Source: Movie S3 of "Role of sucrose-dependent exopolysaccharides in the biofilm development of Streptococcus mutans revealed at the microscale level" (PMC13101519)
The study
The authors track Streptococcus mutans (ATCC 25175), a bacterium that grows as chains of cells, in flow cells at 37°C under a microscope with a 100× oil objective. They test how exopolysaccharides (mainly glucans) made from sucrose affect biofilm development, comparing wild type with a gtfB deletion mutant, with and without sucrose.

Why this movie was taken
It belongs to the part on surface attachment, and follows one cell chain at the surface. It is a single grey-scale panel that appears to be bright-field, with no fluorescent marker visible. The authors use cell appearance as the readout: a black cell is taken as attached to the surface, a bright cell as not attached. The strain and medium are not stated in the caption; the text cites the movie when discussing wild type in BHI + 1% sucrose, so that is likely but not certain. Scale bar 2 µm. 400 frames; the frame interval is not given and no clock is printed.

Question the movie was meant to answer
Does the appearance of the individual cells in a chain change over time, and what does this say about how a chain attaches to the surface?

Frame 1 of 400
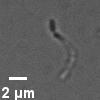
The system is a single chain of Streptococcus mutans, an ovoid coccus that divides across its long axis and leaves daughters joined by septal wall, so several cells meet the surface as one flexible unit. From other work, first contact relies on weak physical forces and wall adhesins such as the sucrose-independent adhesin P1 (PMC9431626). When sucrose is present, glucosyltransferases including GtfB build sticky glucans that glucan-binding proteins hold, strengthening the bond (PMC4437697). This chain is probably wild type in sucrose medium, but the movie alone cannot confirm that. The experiment asks whether each cell in the chain holds the surface independently and whether that hold changes over time.

At the start the chain is only partly attached. Two neighbouring cells at one end are dark, the authors' sign of attachment, while the rest of the curved chain, probably three cells, grades through an almost contrast-free stretch to a bright free end. Because bright-field contrast depends on a cell's height relative to focus, this gradient suggests that the chain rises away from the surface beyond its two-cell anchor. Freely floating chains in the same study also show dark and bright cells, so darkness reports height first, and attachment only when the cell also stays put. The free part should be able to swing with Brownian motion and flow, bringing further cells into contact or pulling on the anchor; one frame cannot show which.

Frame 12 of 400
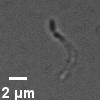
The chain keeps its two-cell anchor, while the cells beyond it probably bob through small changes in height. Both dark cells hold their position and angle, so the bond at this end resists whatever drag and thermal jostling the rest of the chain passes to it. The unattached cells turn brighter and fainter from moment to moment. The dark stretch reaches a little further along the second cell and faintly into the third by the end, but it has lengthened and shortened along the way, so I would not call this a new attachment.

The free cells hardly shift sideways and the curve of the chain persists, which suggests that the septal joints are fairly stiff or that steady flow limits their swing. The third cell may be hovering close to the surface, where adhesins or glucan could catch it, although slight focus drift could also produce some of this flicker.

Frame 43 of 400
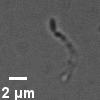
The chain is probably being drawn down toward the surface from its anchor outward. The second cell is now dark along its whole length, and the third, which only hovered near contact before, has darkened clearly. This came late: for most of the interval the third cell stayed faint and fluctuating, then it darkened steadily over the last stretch. The next cell along has lost much of its brightness, as expected if it too is sinking toward the focal plane, while the end cell stays bright and so still unattached. The end cell's bright streak has shortened to a compact spot about 0.5 µm long and sits about 0.2 µm farther out, as if this end has changed its tilt.

Because the first cell keeps its contrast and the tip stays as bright while the cells between them darken, focus drift alone is a poor explanation. The likelier one is zipper-like: each held cell keeps its neighbour close through the shared septum, so Brownian dips give adhesins or glucan repeated chances to catch it. The third cell remains paler than the anchor, so it may be tethered only loosely and could lift again.

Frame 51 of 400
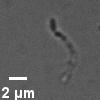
The third cell stays close to the surface but is not yet firmly held, and the chain makes no lasting gain over this interval. That cell darkens further at first, pales partway through while the two anchor cells lose little of their darkness, then darkens again, ending about where it started. Part of the paling falls in frames where the whole field briefly lightens, but it also persists in a normally lit frame between them, so a small change of height or focus probably adds to it. If height is responsible, this cell is still bobbing within a narrow range. A weak tether through a few adhesins or glucan strands would allow that, but so would no bond at all, with the septum to the attached second cell simply keeping it low.

The cells beyond remain nearly without contrast, and the end cell is still bright and unattached, its slight dimming no larger than its usual flicker. The zipper-like spread I proposed therefore remains possible, but it has paused at the third cell rather than advanced.

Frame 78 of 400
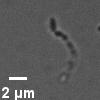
The outer part of the chain is still fluctuating in height or focus, and its cells change together rather than being caught one by one. The third cell and the cell beyond it darken together early on, pale together soon after, then recover unevenly to finish darker than at the start. The far half of the second cell swings about as strongly, while the first cell stays steadily dark. An arm hinged at its base should move more toward its free end, so a swing of similar size along three neighbouring cells fits a stiff stretch of chain rocking as one, or a slight focus change to which the first cell, already near best focus, would be insensitive.

The third cell reached a similar darkness early in this interval and lost it, so its present darkness is not yet evidence of a lasting bond. The second cell's far half also pales at times, so I was too confident in treating that whole cell as firmly held.

The anchor is also growing. Since the first frame the first cell has lengthened from about 1.3 to 1.4 µm without losing darkness, and the second has turned by about 6° about their shared septum. The end cell remains bright and unattached, so the zipper-like spread is still unproven.

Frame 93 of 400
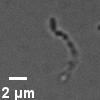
The third cell is holding close to the surface and ends the interval a little darker than it began, though the chain gains no clearly attached new cell. Its contrast stays within a narrow range for most of the interval. The whole field lightens briefly several times, which accounts for some of its paling, but it also pales partway through when the field is normal, so it is not completely steady. At the last frame the third cell, the fourth cell and the far half of the second all darken together while the first does not, so this stretch of chain may have settled slightly or the focus may have shifted; one frame cannot decide.

The third cell's half nearest the second cell is usually the darker, which suggests the cell still tilts upward away from the anchor. A few adhesin or glucan contacts could be holding it near the surface, but the stiff septum to the second cell could do the same, so I would call it a candidate for attachment only. Beyond it, the fourth cell remains pale and variable and the end cell stays bright, if anything brighter than before, so the outer chain is still unattached.

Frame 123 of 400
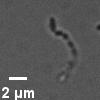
The third cell stays near the surface but its contrast still wavers slightly, so the chain's attachment does not clearly advance. It pales early, recovers, pales again and ends dark. The fourth cell and the far half of the second waver with it, and both halves of the third cell change by similar amounts, so this is not one cell's loose end flapping about a hinge; the outer stretch is moving as one, or the focus is shifting slightly. The first cell stays dark throughout. My earlier suggestion that adhesins or glucan might be holding the third cell therefore gains no support here.

As the third cell darkens it shows two lobes with a waist between them, like the second cell. These are probably cells part-way through division, with the waist marking the forming septum; the waist was already faintly visible, so its clearer outline probably reflects height or focus rather than new constriction. Growth is more evident in the first cell, now close to 1.5 µm long, and in the second, which has turned about 4° more since the interval began.

The fourth cell remains pale and variable. The bright end cell looks briefly elongated at the end, perhaps by tilting slightly, but it remains unattached.

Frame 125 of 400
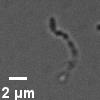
The chain's attachment does not visibly change over these two frames: the two anchor cells stay dark, the third cell stays nearly as dark, and the end cell remains bright and therefore unattached. A brief lightening of the whole field in the middle lifts background and cells together, so it is an illumination effect and not a release from the surface.

The small differences are still useful. The waist of the third cell, clear a moment ago, is now blurred, and a septum could not form and vanish this quickly. This supports reading its sharpness as a matter of height, focus or image quality, not of division progressing. The end cell is again rounder after its brief elongation, so the tilt I suggested is either a reversible wobble or just flicker. The fourth cell stays pale, leaving the outer chain hovering above the surface with no sign of a new bond.

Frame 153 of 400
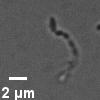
The third cell is lying near the surface more evenly along its length, but the chain gains no clear new attachment. That cell darkens and pales several times during the interval, and the far half of the second cell and the fourth cell do so with it while the first cell stays dark. The outer stretch is therefore still rocking as one, or slight focus changes are showing through. On average the third cell's far half is now about as dark as the half next to the anchor, so the upward tilt I inferred earlier has probably flattened out. If so, the septum linking it to the fourth cell is also being held lower, giving that cell more chances to touch.

A few adhesin or glucan contacts under the third cell could explain this, but so could chain stiffness alone, and it remains paler than the two anchor cells. The anchor keeps growing: the first cell is now just over 1.5 µm long. The fourth cell is still faint and changeable, and the end cell stays bright and unattached. The chain therefore still rises from the surface, with the main climb now beyond the third cell.

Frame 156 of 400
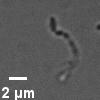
The chain's attachment does not visibly change over these three frames: the two anchor cells stay dark and in place, and the end cell stays bright, so unattached. The third cell pales slightly and partly recovers, but the whole field lightens and darkens again over the same frames, so this is mostly illumination and not a cell lifting and resettling.

The third cell ends a touch paler than it began, with its two halves still about equally dark. That fits a cell lying fairly level just above or lightly on the surface, held by the septum to the second cell and possibly by a few adhesin or glucan contacts. The fourth cell is, if anything, fainter, so the lower position I suggested for its joint with the third cell has not yet led to visible capture.

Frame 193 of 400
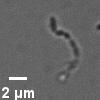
The chain is settling closer to the surface farther from its anchor, with the third cell held low and the fourth now starting to follow. The third cell soon darkens again and stays dark along its whole length. The fourth cell, faint at the start, darkens gradually through the interval and is most distinct near the end, where its slight easing coincides with a lightening of the whole field. The second cell's far half darkens a little too, but the first cell does not, and the end cell grows brighter over the same frames. Cells changing in opposite directions make a uniform illumination or focus change a poor explanation.

This supports my earlier idea that a lower joint between the third and fourth cells brings the fourth within reach. Glucan or adhesin contacts under the third cell are now more plausible, though septal stiffness could still hold it down. The fourth cell is patchy and has darkened and paled before, so it is probably hovering. The end cell is compact, bright and unattached; its contrast is now well above that at the start of the movie, so it is not sinking with its neighbours and may be tipping up.

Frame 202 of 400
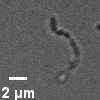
The chain keeps the lower posture it had reached but gains no clear new attachment. The third cell stays dark along its whole length, without the paling of its far half that marked earlier bobbing, and it follows the anchor cells even when the whole field briefly lightens. Holding this level makes a few adhesin or glucan contacts under it more believable, although a stiff septum to the firmly held second cell could still explain it.

The fourth cell remains patchy and much fainter than the third, sharpening slightly midway and then easing back, so it is probably still hovering within reach of the surface and not yet caught. The end cell stays as bright against its surroundings as before and hardly moves sideways, so the chain still climbs from the surface across its fourth cell and the tip shows no sign of descending.

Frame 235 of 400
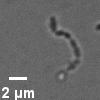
The chain is being drawn closer to the surface at its fourth cell, though not yet in a way that proves a bond. That cell sharpens, blurs and sharpens again, fades near the end as the field lightens, then finishes as a more continuous, two-lobed body. The field is still light at that point, so this last gain is not simply illumination, but it is recent and could reverse as earlier ones did. The third cell keeps its dark outline apart from that same late fade, which makes a lasting hold there more believable.

The fourth cell is repeating what the third did earlier: bobbing, then becoming outlined once the neighbour on its anchor side was low. That fits the zipper-like spread, with the shared septum limiting the fourth cell's height and adhesins or glucan perhaps catching it on each dip. The end cell stays bright and unattached, so the chain's remaining rise is now probably concentrated near the fourth cell's outer joint.

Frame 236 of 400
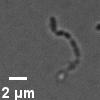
The chain's attachment does not visibly change over this single frame: the two anchor cells and the third cell stay dark in the same positions, and the end cell stays bright, so unattached. The whole field darkens and takes the cells with it, so their deeper tone, and the slight dimming of the end cell, report illumination and not descent.

The fourth cell is the one exception, because it does not gain contrast with the others. Its two-lobed outline becomes patchier and a little fainter against its surroundings, most clearly in the half toward the end cell. That is within its usual flicker, but it shows that the continuous outline seen a moment ago was not yet a stable hold. The fourth cell is probably still bobbing just above the surface, kept low by its septum to the third cell, with any adhesin or glucan contact weak or absent.

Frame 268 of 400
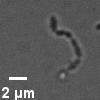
The fourth cell is settling lower, extending the chain's gradual approach to the surface, but it is still paler than the cells on its anchor side. Its patchy outline sharpens, pales, partly while the field lightens, then returns as a nearly continuous body reaching back to the joint with the third cell. Both its halves gain by about the same amount and the outer half remains the darker, so it does not slope simply upward from the joint; the steep rise probably lies between it and the bright tip.

The third cell pales slightly with it midway but stays dark, so a lasting hold there, perhaps through adhesins or glucan, is increasingly believable. Its far end has moved outward by roughly 0.15 µm, whereas the separate dark cell nearby hardly moves. Growth behind it probably supplies most of this push: the first cell has reached about 1.6 µm and the second has lengthened slightly while turning further. The contacts under the third cell must therefore allow some sliding.

The end cell brightens further against its surroundings as it shifts slightly, so it is still unattached and not descending.

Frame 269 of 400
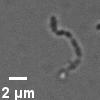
The chain's attachment does not visibly change over this single frame. The two anchor cells and the third cell stay dark in the same positions, and the end cell stays bright, so unattached. The whole field lightens and lifts the cells with it, so their paler tone reports illumination and not release from the surface.

The third cell keeps the slightly outward position it had reached, so that small shift was not a one-frame wobble. The fourth cell remains joined to it as a fainter, uneven body, probably still held low by the shared septum with weak adhesin or glucan contact at most. Its darkest part still lies toward its middle and outer half, not beside the joint, which again places the steeper rise between it and the bright tip.

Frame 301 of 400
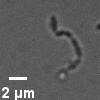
The fourth cell is settling closer to the surface and now resembles the third cell more than the bright tip. Early in the interval it darkens into a nearly continuous body, blurs and pales partway through, then recovers and ends as a sharper outline with a waist like those of its neighbours. The third cell and the far half of the second pale slightly during the same mid-interval dip, so the fourth cell was not moving alone: the outer chain shifted a little in height, or the focus did.

Each recovery now brings the fourth cell closer to the third cell's tone, the same halting course the third cell took earlier. This fits the zipper-like reading: the low third cell limits the height of the shared septum, and adhesins or glucan may catch the fourth cell during its dips.

The anchor is meanwhile bending. The second cell turns by about 7° and its end beside the first septum begins to swing round, making a sharper corner with the still-lengthening first cell. Growth between partly held neighbours could push it there, though flow could help. The end cell is as bright against its surroundings as before and remains unattached.

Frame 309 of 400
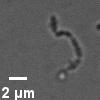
The chain gains no new attached cell over this short interval, and the fourth cell slips back slightly from its sharper outline, so it is probably still bobbing just above the surface. The field lightens and darkens repeatedly, but its first and last levels are similar, and between those two moments the fourth cell becomes patchier and a little paler, losing its clear two-lobed shape. The waists of the second and third cells also soften, so a small change in focus or image quality may account for part of this.

The anchor cells and the third cell stay dark and in place, which keeps a lasting hold on the third cell believable. The fourth cell remains low, probably through its septum to the third cell, with any adhesin or glucan contacts too few to steady it. The end cell stays bright and hardly moves, so it is still unattached. The zipper-like spread is therefore paused at the fourth cell.

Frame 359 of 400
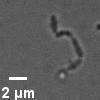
The chain is being bent by growth at its inner joints while its attachment spreads little further. The first cell has lengthened by nearly 0.1 µm, and the second turns by about 8°, its inner end swinging round so that it now arches away from a sharp corner at the first septum. The third cell stays dark and its far end moves outward by roughly 0.1 µm, mostly in the second half of the interval, as it too appears to lengthen by about that much; the separate dark cell nearby hardly shifts. Cells that elongate between partly held neighbours must slide, pivot or buckle, so any adhesin or glucan contacts beneath the second and third cells are not rigid. Flow could contribute to the bend.

The fourth cell's inner end follows while its outer end stays put, making a sharper corner at that joint as well, where a pale notch separates the two cells. It becomes a smoother, more continuous body midway, then patchier again, still paler than the third. The end cell becomes slightly brighter, so it remains unattached, and scarcely moves sideways.

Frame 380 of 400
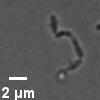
The chain keeps its bent posture and gains no lasting attachment, while the outer cells still waver slightly near the surface. The fourth cell darkens briefly into a continuous body, pales, then becomes patchy and faint late on before recovering to about its starting tone. The whole field lightens on and off during that late dip, but the dip also holds in the normally lit frames between, where the fourth cell loses about a quarter of its contrast, the third less and the second least. Illumination alone therefore does not explain it, and a change that grows outward along the chain fits the outer cells lifting slightly, though a small focus change is still possible.

The third cell fades more beside its septum with the second cell than at its far end. A cell held down only by that septum should waver most at its far end, so this hints at some adhesin or glucan contact farther out, though one brief dip is weak evidence. The outward shift of its far end persists and hardly grows. The end cell remains bright and therefore unattached.

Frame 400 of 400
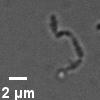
The chain ends still only partly attached, though its fourth cell now lies low for most of its length. After paling early, when the whole field lightens, that cell darkens into a continuous body that holds for much of the interval and eases only slightly at the end. The third cell stays dark and in place, so a lasting hold there remains believable.

The bright tip draws about 0.1–0.15 µm toward the fourth cell but does not dim; its contrast is now nearly twice what it was at the start. It is therefore still unattached and shows no sign of descending, and it may instead be rising or tipping upright as the fourth cell flattens beneath it.

Across the movie, cells of one chain did change appearance individually, darkening haltingly from the anchor outward, while the anchor itself grew: the first cell lengthened from about 1.3 to 1.8 µm and the second swung through about 40°. This fits zipper-like attachment, in which septa keep neighbours within reach and adhesins or glucan probably catch them. Without a glucan marker or a sucrose-free comparison, the movie cannot show which molecule holds them.

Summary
A *Streptococcus mutans* chain meets the surface as ovoid cells joined by septa, so an attached cell keeps its neighbours within reach. At frame 1, two dark, attached cells anchor a chain that rises to a bright free end. The third cell darkens from about frame 30 to 100, then changes little. The fourth darkens gradually from about frame 40 onward and is mostly dark, though paler, at frame 400. The end cell never darkens; its contrast nearly doubles.

The chain also grows. The first cell lengthens from about 1.3 to 1.8 µm while dark throughout, so this is growth rather than flattening. The second and third cells lengthen too, and the second swings through about 40°. Growth therefore probably drives much of the third cell's outward movement. Adhesins or glucan may hold the settled cells, but neither is labelled. No frame interval is given; if this strain grows like another wild type in BHI, doubling in about 93 minutes (PMC4399832), the movie spans very roughly 40 minutes.

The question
Yes, individual cells change appearance, and they do so at different times. Frame 1 shows two dark cells; frame 93 adds a darker third cell; frames 193, 269 and 400 show the fourth becoming progressively more distinct while the tip stays bright. The chain therefore approaches the surface cell by cell from its anchor rather than all at once.

The slow trend is the secure part. The short reversals are shared by the second cell's far half, the third and the fourth, and a separate cell nearby varies with them in the opposite sense, so some are probably slight focus changes rather than bobbing. Uniform focus drift cannot easily explain the trend, because the fourth cell darkens while the tip brightens.

The movie answers the first part clearly and the second partly. Darkness reports height relative to focus: in the study's freely floating chains, whole chains can be dark, and they tumble from one frame to the next. What marks this chain as attached is that its dark cells also stay put. No pull or flow change tests bonding, one chain gives no frequency, and sucrose's role cannot be judged without a comparison.

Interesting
First, the first cell grows while attached. Its outer pole advances about 0.4 µm, its inner end about 0.2 µm. In a related ovococcus, new side wall is added outward from midcell (PMC6386697), so the poles should be pushed apart and contacts near them must slide or be renewed. I am confident of the growth, less so of the mechanism. Labelled adhesins tracked with pulsed wall labelling would test this.

Second, the second cell pivots steadily while dark and is arched at frame 400, with a sharp corner at the first septum that develops around frames 285–340. Growth between partly held neighbours may be buckling the chain. In *E. coli*, polar adhesion combined with elongation likewise builds tension and reorients daughters (PMC5856753). I am moderately sure; flow could contribute. Blocking growth, or reversing flow, should separate these.

Third, the bright end cell shortens from a streak to a compact spot by about frame 43, then becomes rounder and steadily brighter as the fourth cell flattens. It may be standing upright and seen end-on, so its brightness could reflect orientation as well as height, and its posture could delay capture. This is tentative; a higher position or defocus could look similar. Confocal stacks of membrane-stained chains would show its tilt and any hidden cells above it.

